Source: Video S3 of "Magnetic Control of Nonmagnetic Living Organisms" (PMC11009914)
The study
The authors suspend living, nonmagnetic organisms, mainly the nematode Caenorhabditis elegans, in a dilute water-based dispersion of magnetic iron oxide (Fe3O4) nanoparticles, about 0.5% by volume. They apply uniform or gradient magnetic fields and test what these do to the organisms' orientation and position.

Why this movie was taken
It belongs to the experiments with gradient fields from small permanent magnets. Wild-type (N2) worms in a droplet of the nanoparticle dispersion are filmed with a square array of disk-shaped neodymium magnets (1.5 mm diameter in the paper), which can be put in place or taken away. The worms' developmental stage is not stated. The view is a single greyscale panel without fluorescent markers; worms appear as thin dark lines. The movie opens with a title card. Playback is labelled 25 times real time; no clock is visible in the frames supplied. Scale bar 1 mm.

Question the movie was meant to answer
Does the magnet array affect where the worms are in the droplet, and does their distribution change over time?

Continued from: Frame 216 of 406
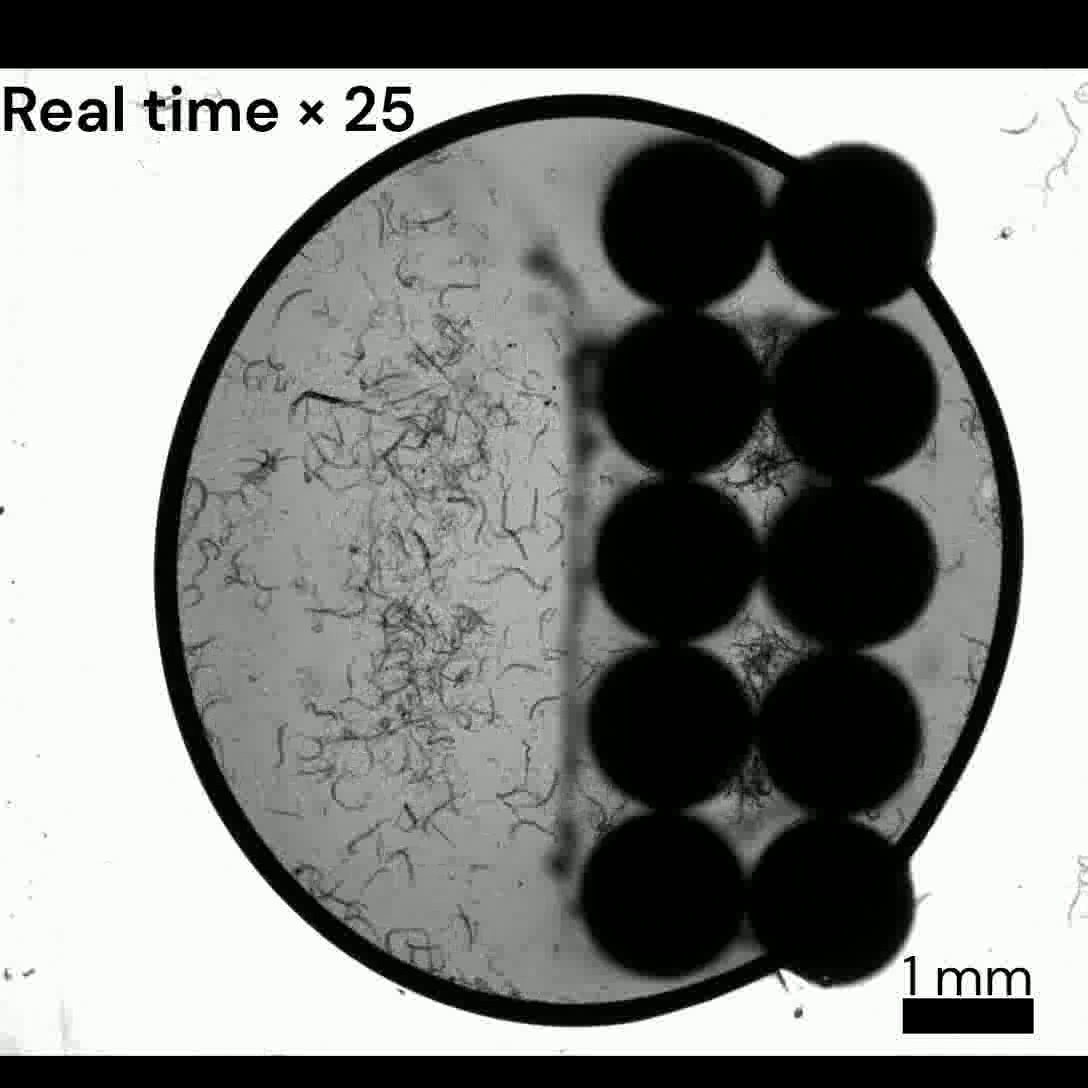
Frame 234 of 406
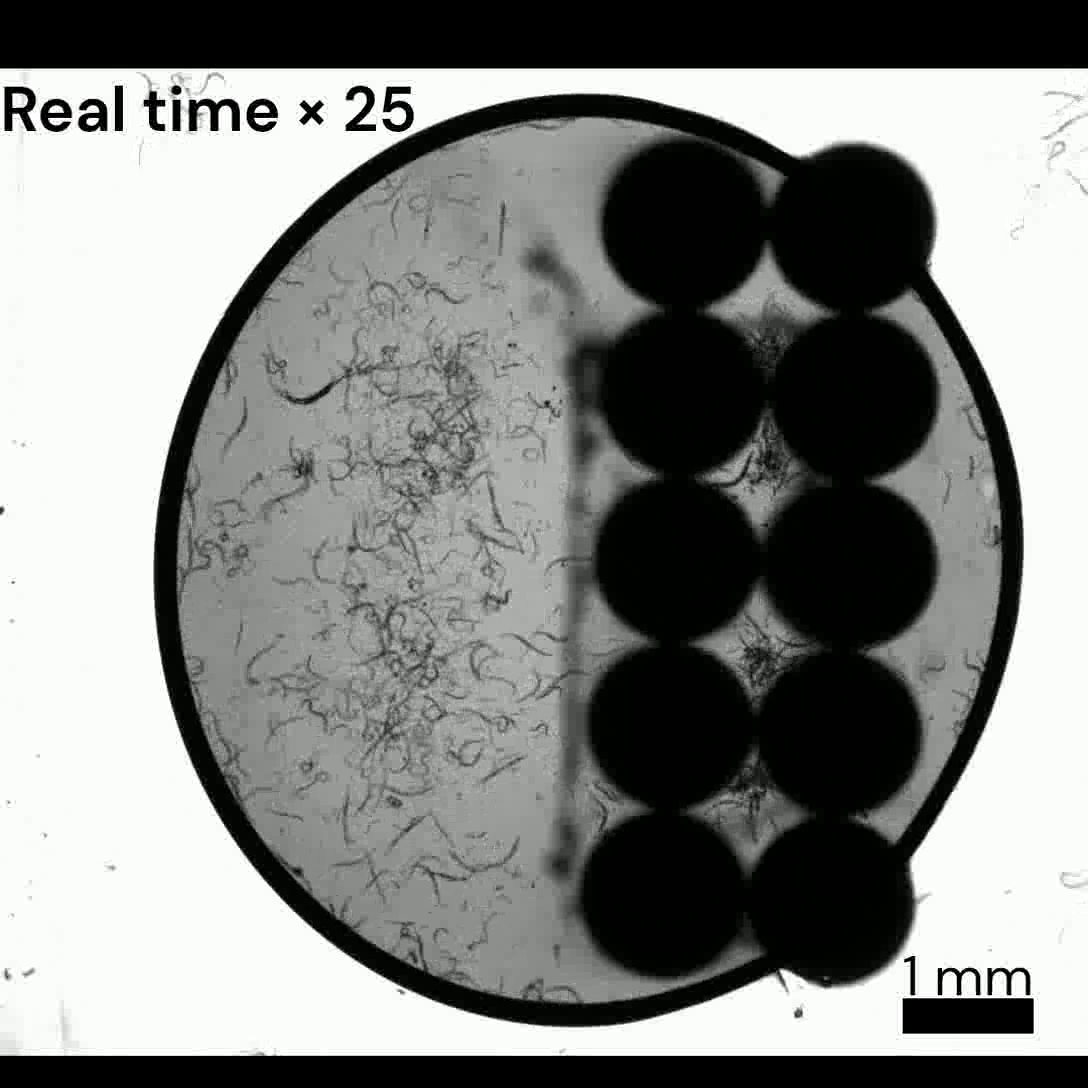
The population has settled close to a steady state, in which magnetic push and swimming roughly balance. Over about 15–18 s (at 25–30 frames per second), the crowd's front edge keeps its distance from the array. A few worms still bend and turn in the cleared strip, so at this distance the push probably biases swimming rather than overpowering it.

Between the disks, all four gaps keep their tangles while the bodies rearrange. In one gap, a thicker worm changes its curve but stays beside its tangle, so the worms remain active while confined. Weak-field trapping fits, although mutual entanglement could also hold them.

The thick worm outside unfolds from a hook into a smooth arc in place. A small tangle nearby instead drifts about 0.3 mm away from the rim, toward the magnets, while its neighbour holds position. Repulsion alone would not predict that; the tangle's own uneven stroking or a weak local flow probably moves it where the field is faint.

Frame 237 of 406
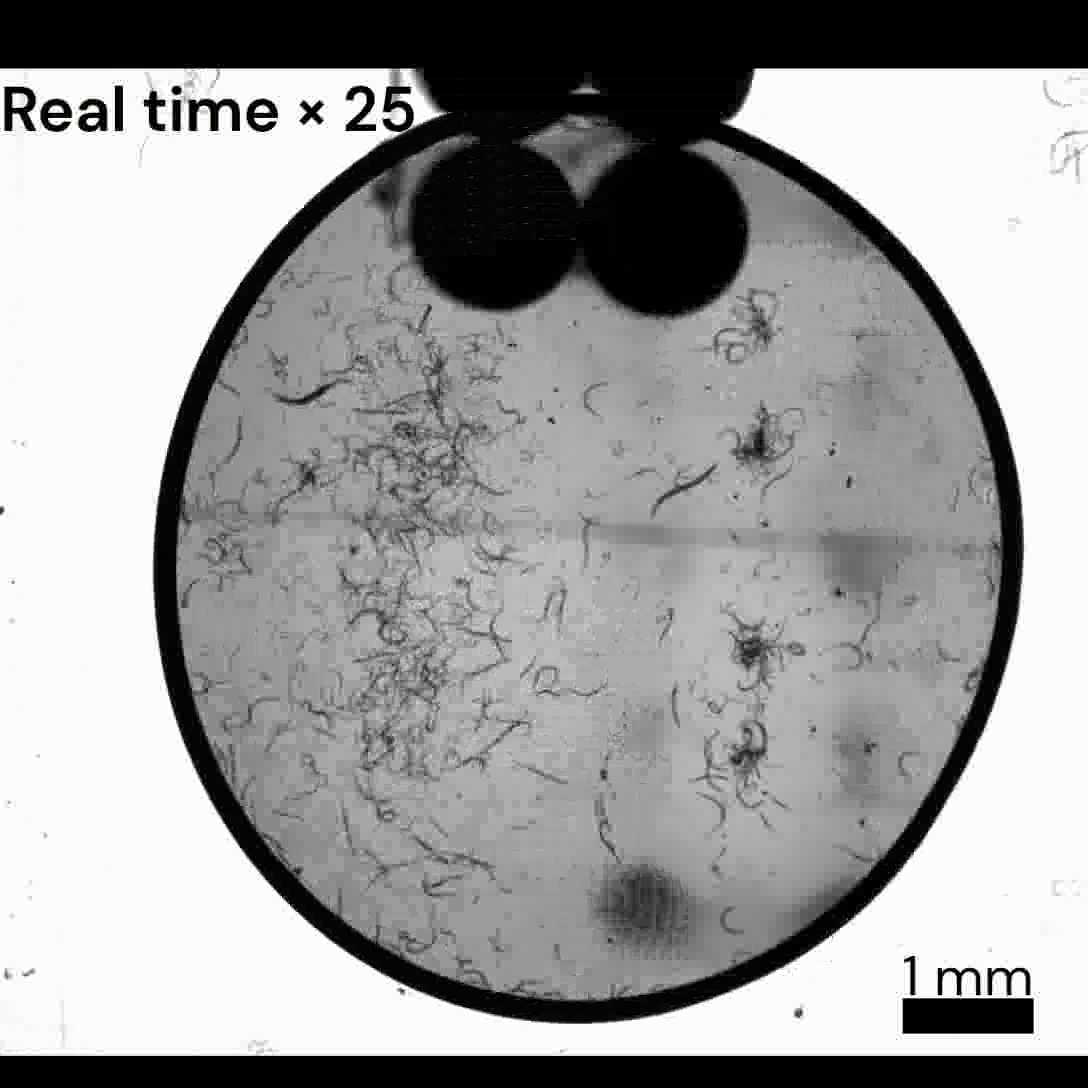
The worms now reveal the pattern the disks were hiding: four compact tangles remain in a line where the gaps between disks had been, while the disk footprints hold only scattered individuals. This strengthens the magnetic-hole reading, because the worms really had left most of the strong-field regions and were not just visible only in the gaps. A few worms lie in the footprints, so clearing was incomplete, though compression residue there could hide thin ones.

Withdrawal takes under 3 s at 25–30 frames per second, too short for swimming to erase the pattern. The tangles shift about 0.1–0.3 mm toward the departing array, probably pulled by its moving weak-field pockets or by stirred fluid. The thick worm from one gap ends about 0.4 mm nearer the main crowd, by swimming or the passing gradient.

Bodies still radiate from each tangle, so entanglement may outlast the trap. The dark strip leaves with the array, confirming that it belonged to the holder. Two disks still overlap the droplet, so release is not complete.

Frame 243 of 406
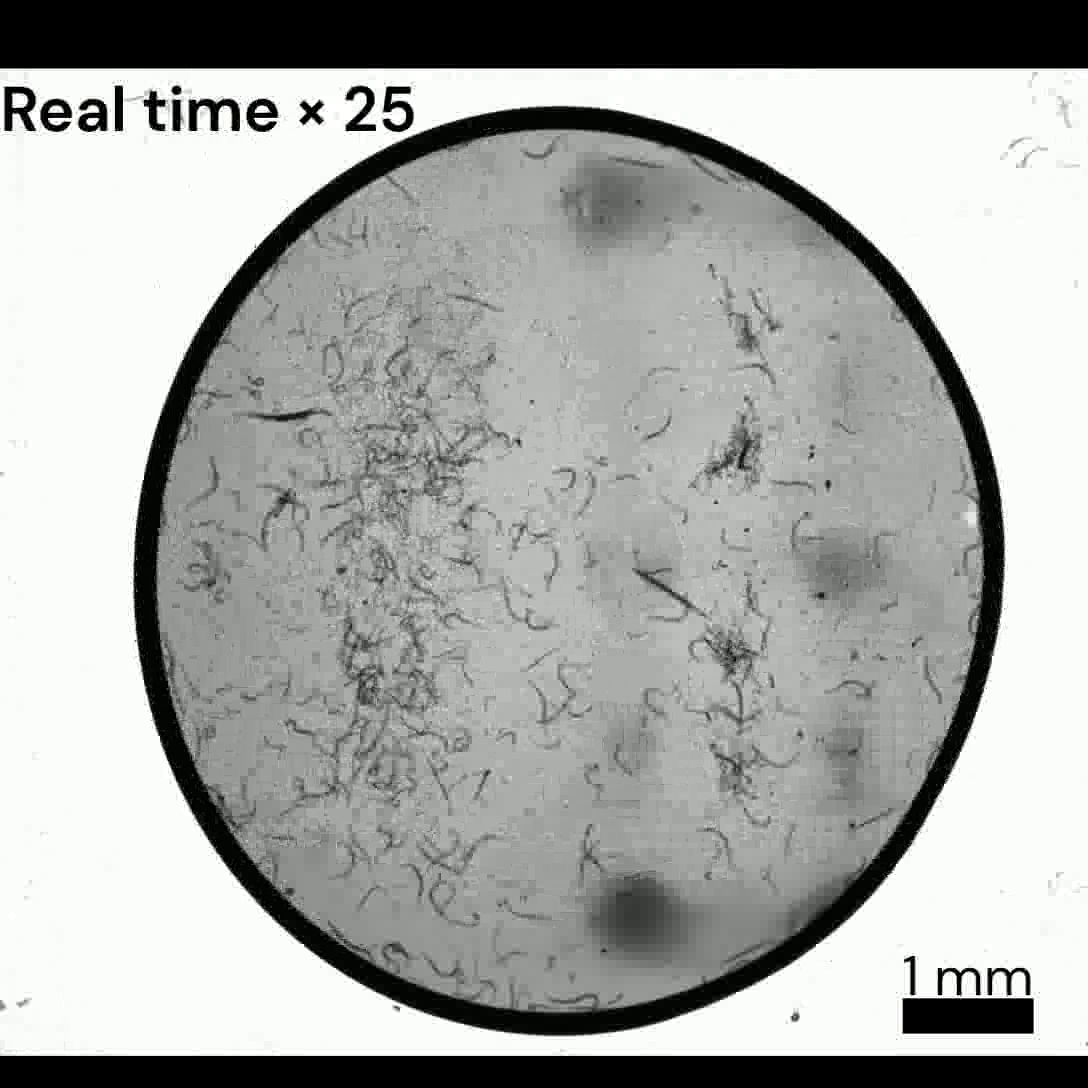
The worms are now free of the magnets, and swimming has begun to loosen the pattern without yet erasing it. Once the array is gone, all four tangles keep almost the same places in the droplet over about 5 s (at 25–30 frames per second). With the field pockets removed, entanglement and the short time available probably hold them there. The lowest tangle becomes looser, and its worms adopt new curves.

The thick worm between the crowd and tangles reverses its bend, straightens and travels about 0.7 mm to the edge of the third tangle. That is roughly 0.15 mm/s, while neighbouring tangles stay put, so it is swimming rather than being carried by flow. The cleared strip holds somewhat more scattered worms, a possible start of remixing.

Diffuse dark patches stay with the droplet, near former disk positions, while the fluid between is paler. They are probably nanoparticle-rich fluid, gathered where the field was strong: the particles have moved opposite to the worms, as expected if the worms act as magnetic holes.

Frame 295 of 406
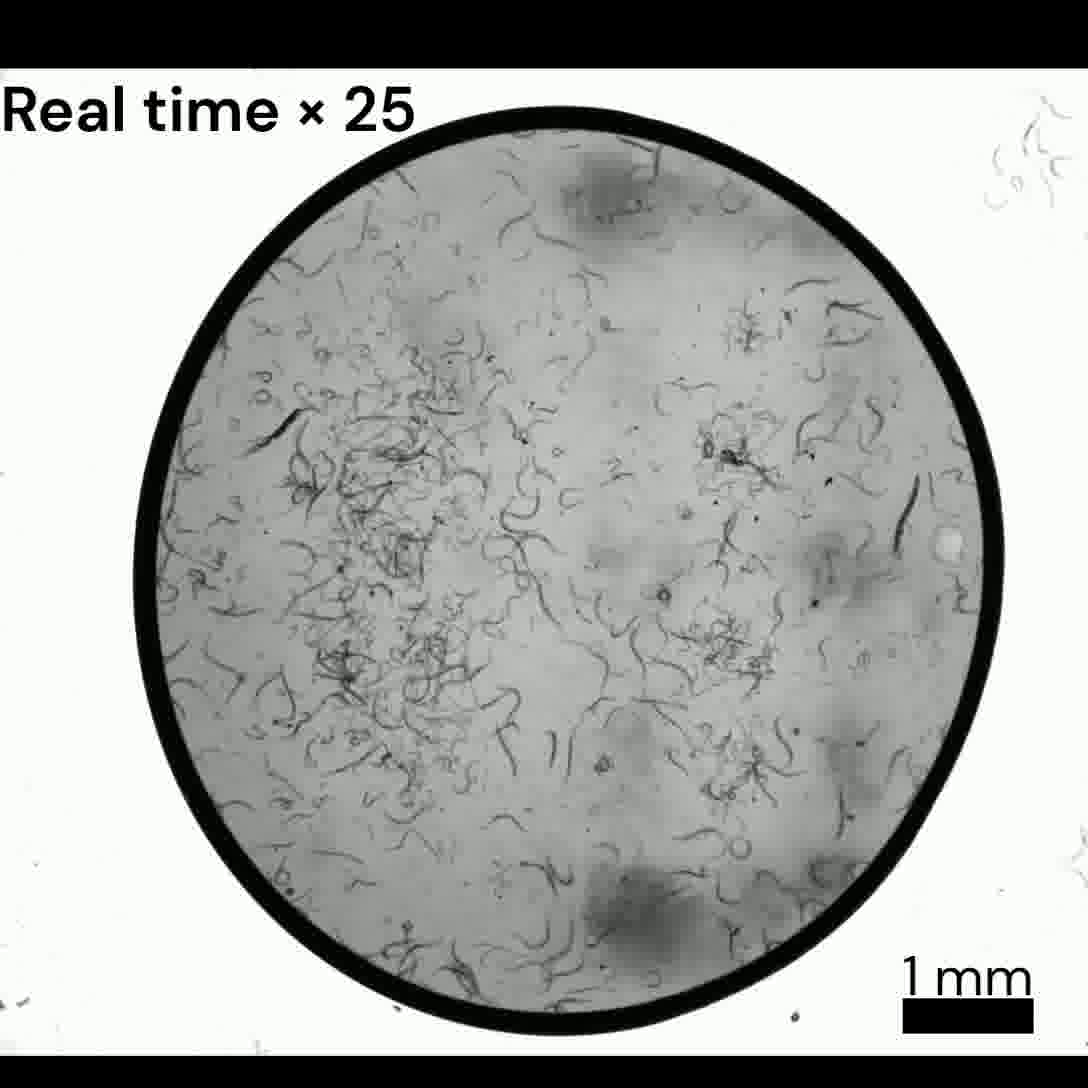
Swimming remixes part of the population: without a field to bias them, the worms' own strokes carry them back into the fluid the magnets had cleared. The strip beside the crowd gains worms mainly in the first 12–14 s (at 25–30 frames per second), reaching about half its pre-magnet coverage, and then gains no more over the rest of these 43–52 s. The crowd thins and spreads, and its densest line creeps back only about 0.2 mm. The four tangles open into looser clusters, the uppermost becoming sparse, but they keep their places. Some of their bodies hold nearly the same outline for over ten seconds, while worms in the crowd and strip are completely rearranged. The clusters therefore probably keep slow or stuck worms as well as entangled ones.

What is probably the same thick worm turns back and forth beside the third tangle, then crosses the line of tangles toward the far rim, covering about 1.2 mm in 7–9 s. The one near the opposite edge flexes in place, so shared flow cannot explain both.

The darkest patch pales slightly and broadens, while the others hardly change, so concentrated nanoparticles redistribute more slowly than the worms. Worms also overlap them, giving no sign that the particles themselves repel.

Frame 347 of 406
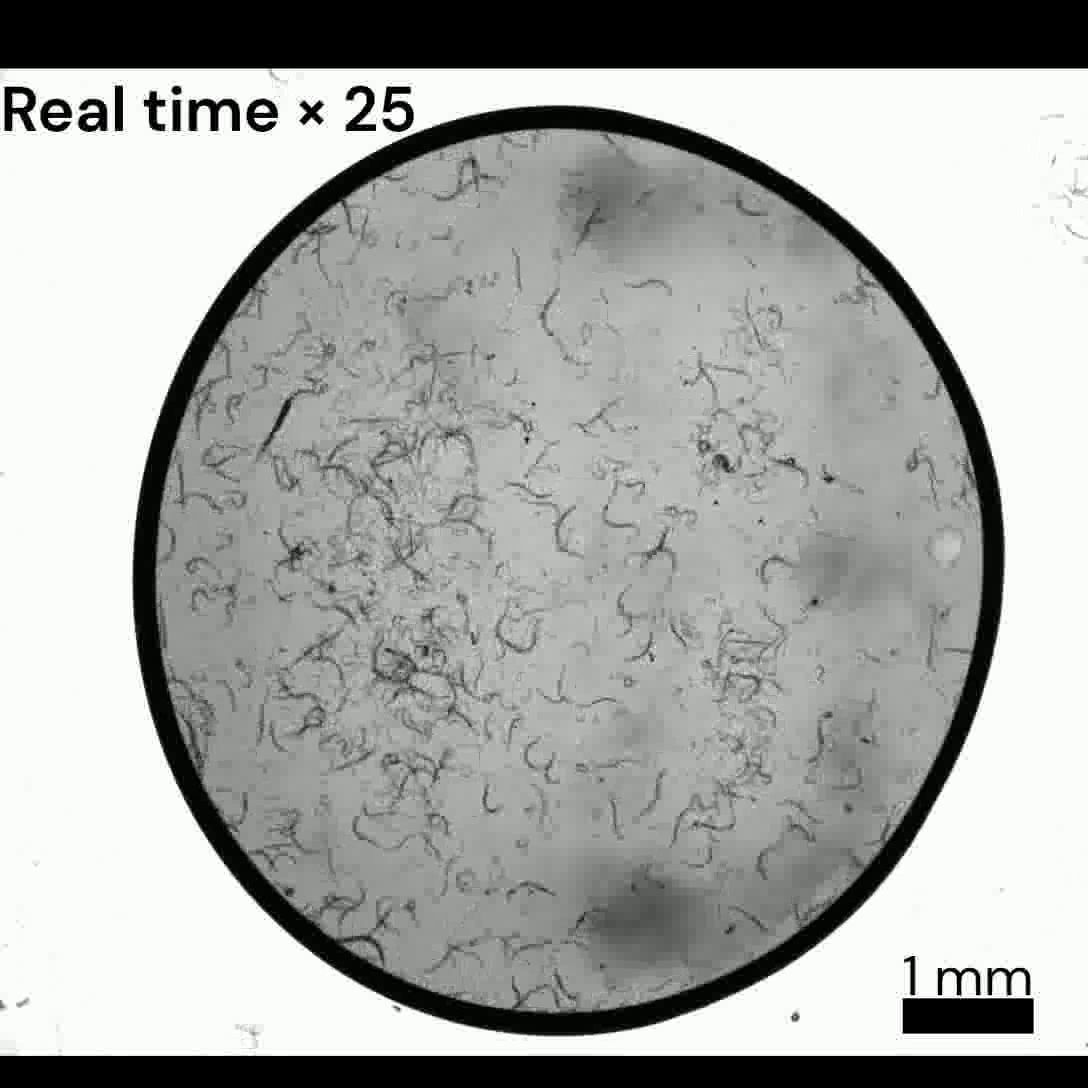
Swimming keeps reshuffling individuals, but the overall distribution hardly changes over these 43–52 s (at 25–30 frames per second). Differently curved worms occupy the formerly cleared strip throughout, yet it stays at less than half its pre-magnet coverage, and the crowd keeps its place and density. Exchange into and out of the strip now probably nearly balances. Most small knots within the crowd form and come apart in changing places, although one dark knot in its lower part is still compact at the end.

Among the four clusters, the two lower ones spread into a loose, nearly continuous band, while the second keeps a dark core around a coiled, thicker worm that alters its curve only slowly. Many thin bodies in the upper two clusters hold almost the same outline for ten seconds or more, whereas crowd and strip worms turn over within a few seconds. The clusters therefore probably persist partly because their members are sluggish, injured or stuck to the surface, as well as entangled.

The thick worm near the far rim arcs, turns and travels about 2.5 mm in the first half, roughly 0.1 mm/s. Its counterpart across the droplet flexes in place, again favouring self-propulsion over flow. The nanoparticle patches fade little further. Since the population was already clumped before the magnets arrived, an even spread need not be the endpoint.

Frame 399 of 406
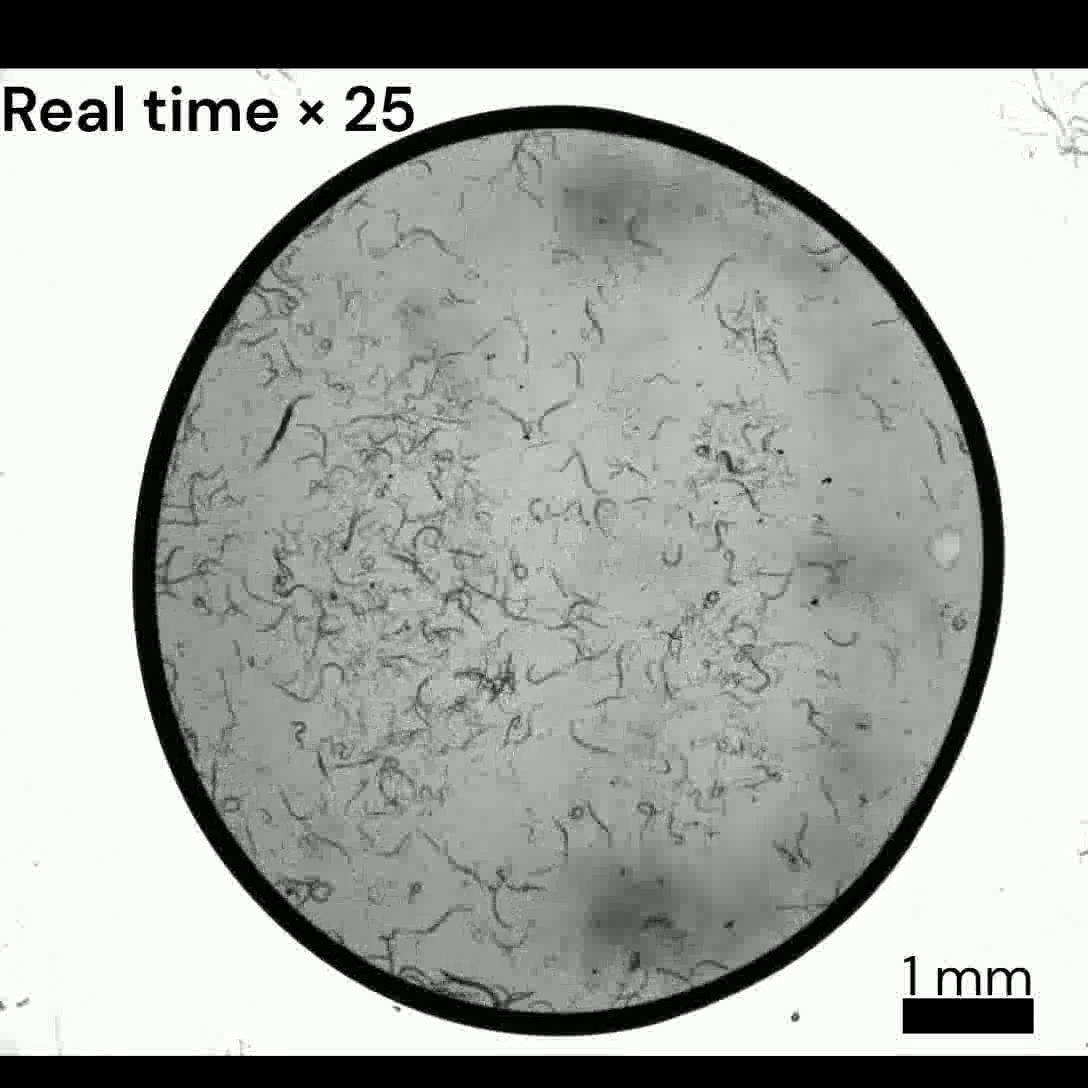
Swimming thins the crowd further, but the magnetic pattern fades slowly in these 43–52 s (at 25–30 frames per second). Coverage of the formerly cleared strip fluctuates without a lasting gain. By the end, worms bridge its lower half, linking the crowd to the third cluster. The lowest cluster is now diffuse, yet the second still surrounds its coiled, thicker worm, which keeps nearly the same S-shape and place throughout. Such a still body among active swimmers is probably sluggish, injured or stuck, so persistence of that cluster need not mean entanglement alone.

One dark knot in the crowd survives throughout and creeps about 0.7 mm toward the strip. It moves about seven times slower than the thick swimmer did, probably because its members' uncoordinated strokes largely cancel. The thick worm opposite repeatedly hooks and straightens in place, showing sustained muscle activity without travel.

The nanoparticle patches persist with worms overlying them. Over two minutes after magnet withdrawal, the crowd's densest line has moved back only about 0.25 mm of the roughly 1.7 mm it was displaced, although its peak density has fallen close to the pre-magnet level. The bias is therefore only partly undone, and slower to undo than to impose.

